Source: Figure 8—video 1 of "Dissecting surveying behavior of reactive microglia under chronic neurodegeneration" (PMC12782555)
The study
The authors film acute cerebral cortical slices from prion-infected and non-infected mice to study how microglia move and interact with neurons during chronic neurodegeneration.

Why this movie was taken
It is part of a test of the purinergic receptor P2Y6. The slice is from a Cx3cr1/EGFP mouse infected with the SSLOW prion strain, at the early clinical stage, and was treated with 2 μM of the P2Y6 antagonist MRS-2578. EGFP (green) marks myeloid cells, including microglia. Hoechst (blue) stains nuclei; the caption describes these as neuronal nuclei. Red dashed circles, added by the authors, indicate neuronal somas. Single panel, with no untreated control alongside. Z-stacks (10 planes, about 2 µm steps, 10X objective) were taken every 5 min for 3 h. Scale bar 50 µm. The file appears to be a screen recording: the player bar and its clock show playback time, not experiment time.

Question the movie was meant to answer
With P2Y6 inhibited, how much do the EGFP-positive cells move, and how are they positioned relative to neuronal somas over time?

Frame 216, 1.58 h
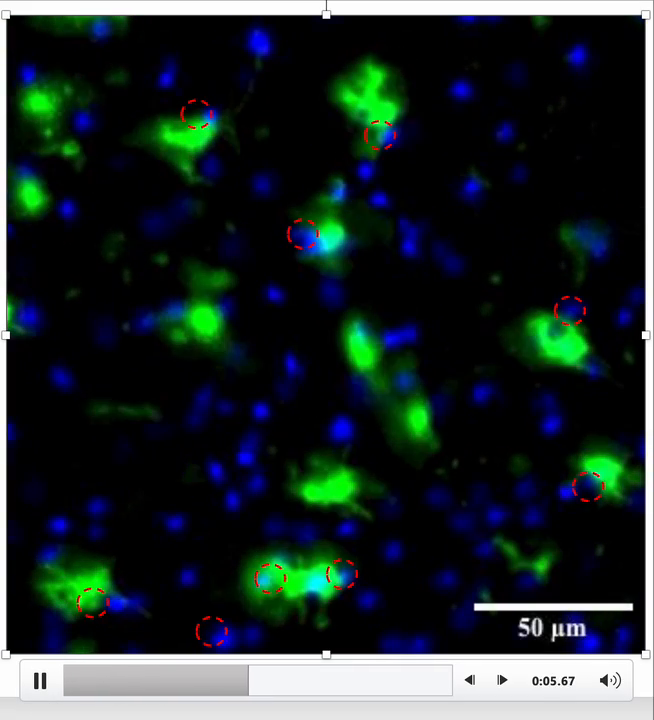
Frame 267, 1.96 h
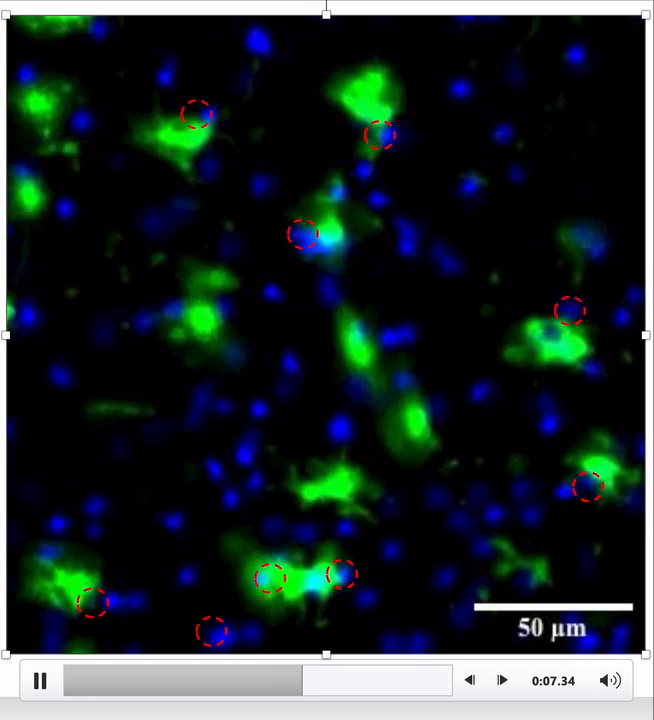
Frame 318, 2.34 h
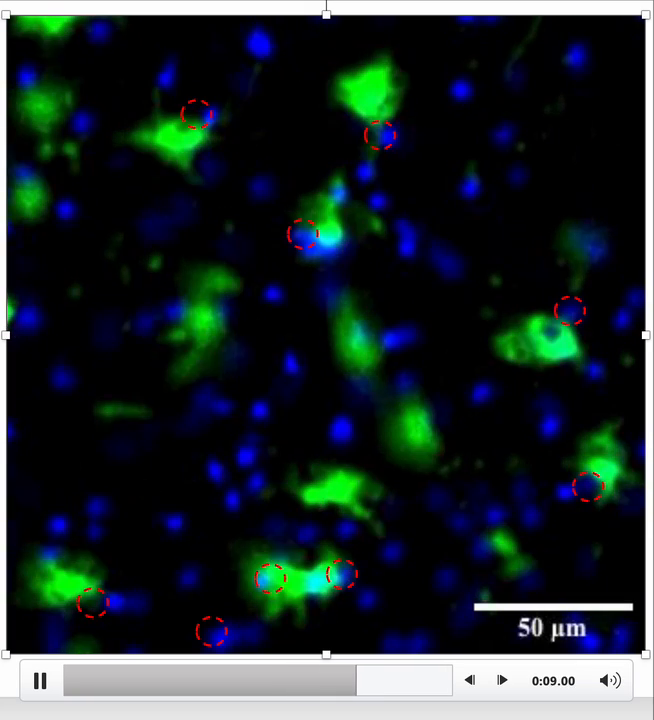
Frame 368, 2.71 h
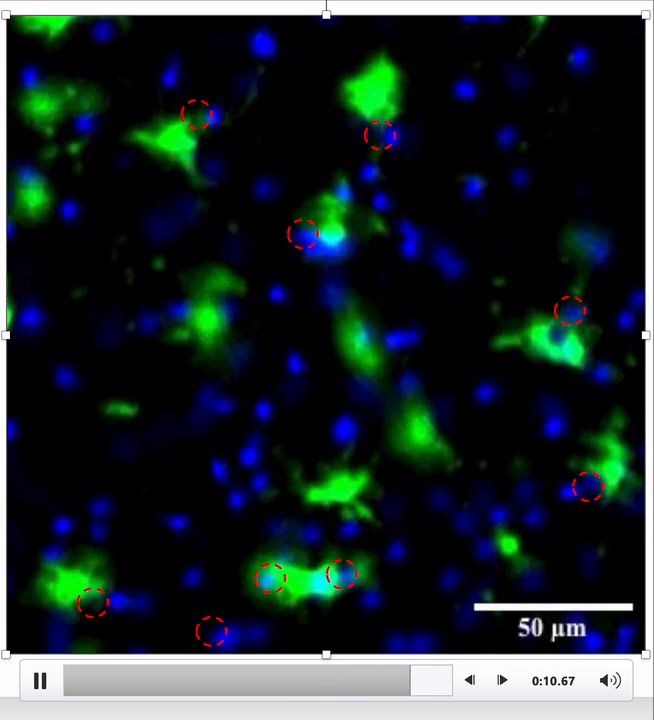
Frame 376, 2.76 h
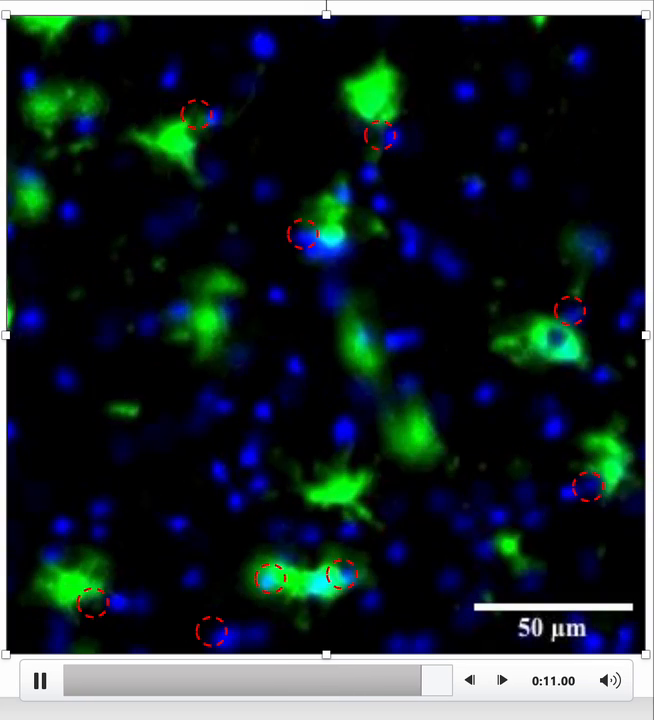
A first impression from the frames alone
A micrometre-scale hollow beside a neuron opens, fills, reopens and changes its rim repeatedly. Frames: from about 70 min a dark hollow appears next to the soma, partly fills, returns, opens as a notch toward the soma, closes and opens again. Inference: repeated opening at one site suggests a reversible cup or cytoplasm pressing on a persistent unlabelled structure, more than a sealed maturing phagosome. Such sampling of a neuron without commitment would be notable with P2Y6 blocked, since other work links this receptor to phagocytosis.

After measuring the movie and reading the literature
A lasting dent in one microglial cell
One immune cell beside a neuron shows a dark hollow about 4-5 micrometres wide near the same spot in 20 of 36 images over three hours, but its apparent opening and closing is no larger than ordinary image-to-image change, and reversible wrapping of neurons is also seen without the drug.

The central claim, that the hollow repeatedly opens and closes, is not established. The hollow's image-to-image change is ordinary for pixels of its brightness, it has no memory from one image to the next, and it follows image jitter. The neuron-facing lip's largest brightening is matched in 18% of 61 comparison boxes and its second largest in 56%. Three-dimensional closure, the contents and a vehicle comparison cannot be tested in this file.

What is seen is a hollow in one microglial soma beside one circled neuron. It is EGFP-poor and up to about 5.6 um across. It is enclosed within 3 um of one tissue site in 20 of 36 images, 14 of them among the last 20. It is not new at 70 min: a smaller hollow lies there from the start, is lost at 55-65 min, and returns by 80 min after a displaced notch. By eye the later basin persists to the end at varying depth.

My best reading is a partial cup moulded to something unlabelled and nearly stationary, probably neuronal cytoplasm or a process. The hollow scatters less in tissue coordinates (1.12 um) than relative to the cell body (1.74 um), and keeps a near-constant offset from the circled nucleus. Two results count against this: hollow and nucleus do not move together step by step, and hollow and cell body do correlate vertically (r 0.50). A thinly covered phagosome or vacuole is therefore a serious alternative.

Nothing ties the behaviour to P2Y6. Reversible cups or rings, larger and holding a nucleus, occur in 2 of 5 other movies, one with drug and one without; in the undrugged one the cell rings a nucleus and then withdraws. The small side hollow itself was found in 0 of 5, but scans of three were confounded by drawn marks or gaps between processes, so this is a weak negative.

The source paper already reports reversible envelopment without phagocytosis, retained under MRS-2578. Its fixed-tissue supplements show C-shaped microglia whose dark void is a NeuN-positive soma. The group's earlier paper describes cup-shaped somas around viable neurons, and aborted cups are quantified in zebrafish microglia. What remains is one smaller example of a known kind. Fast high-NA stacks with neuronal membrane and lysosome labels, in drug and vehicle, would settle it.

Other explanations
1) Phagosome or vacuole in the soma, thinly covered, about 30%. For: smaller dark holes occur in the same cell's left lobe at 140-165 min; hypertrophic lysosomal compartments are reported in such microglia (PMC11601909); hollow and body positions correlate in y. Against: steadier in tissue than relative to the body. Needs a lysosomal marker; cannot be run.
2) The flicker (a separate question from the structure) is mostly projection, jitter, focus or processing, about 65%. For: the four tests listed under observation; 10X objective, about 2 um steps, THUNDER/Lightning background removal. Against: the loss and return at 55-80 min is visible by eye, and sharpness has no matching drop at 120 or 150 min.
3) The hollow itself made by compression or the drawn circle, under 5%: dashes filled in and still found in 20 of 36 images.
4) A P2Y6-specific failure to commit, under 5%: no vehicle movie is supplied for this experiment, and an undrugged cell in fig5-video3 also rings a nucleus and withdraws.

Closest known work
Nearest: PMC12782555 (source, opened): same cells, reversible envelopment without phagocytosis, also with MRS-2578; it describes wrapping of whole somas. Left as new: one smaller hollow, without a visible nucleus, recurring near one site beside a soma; a detail, not a new behaviour. PMC11601909 (opened): cup-shaped microglial somas partly envelop viable neurons in prion disease, few fully engulfed; fixed tissue. PMC9674339 (opened): live zebrafish microglia abort about 40% of phagocytic cups; apoptotic targets, much faster imaging. PMC4336556 (opened): MRS2578 prevents microglial phagocytosis of neurons and it cites UDP/P2Y6 as triggering the cup; outcome is neuron survival, not cup dynamics. PMC8733854 (not opened): P2Y6 knockout prevents phagocytosis of neurons in amyloid and tau settings.

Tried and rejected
Drawn circle as cause: dashes filled in, hollow persists. Missing images: none by the clock. Defocus as sole cause of filling: weak link to sharpness. A separate nucleus inside: none seen. Rhythm: no lag-1 memory. Lip closing as an exceptional event: earlier favoured at 120 and 150 min, now rejected by matched boxes. Absence in other movies by scan: hits were drawn marks, inter-process gaps and a gap beside a nucleus, so only a weak negative. Positive control: the measure finds the visible ring in fig8-video2 (up to 135 um2) and fig5-video3, yet drops in and out while the fig5-video3 ring remains visible, so threshold crossings are not openings. Cannot be run here: three-dimensional closure, contents (membrane or lysosome label), vehicle comparison.

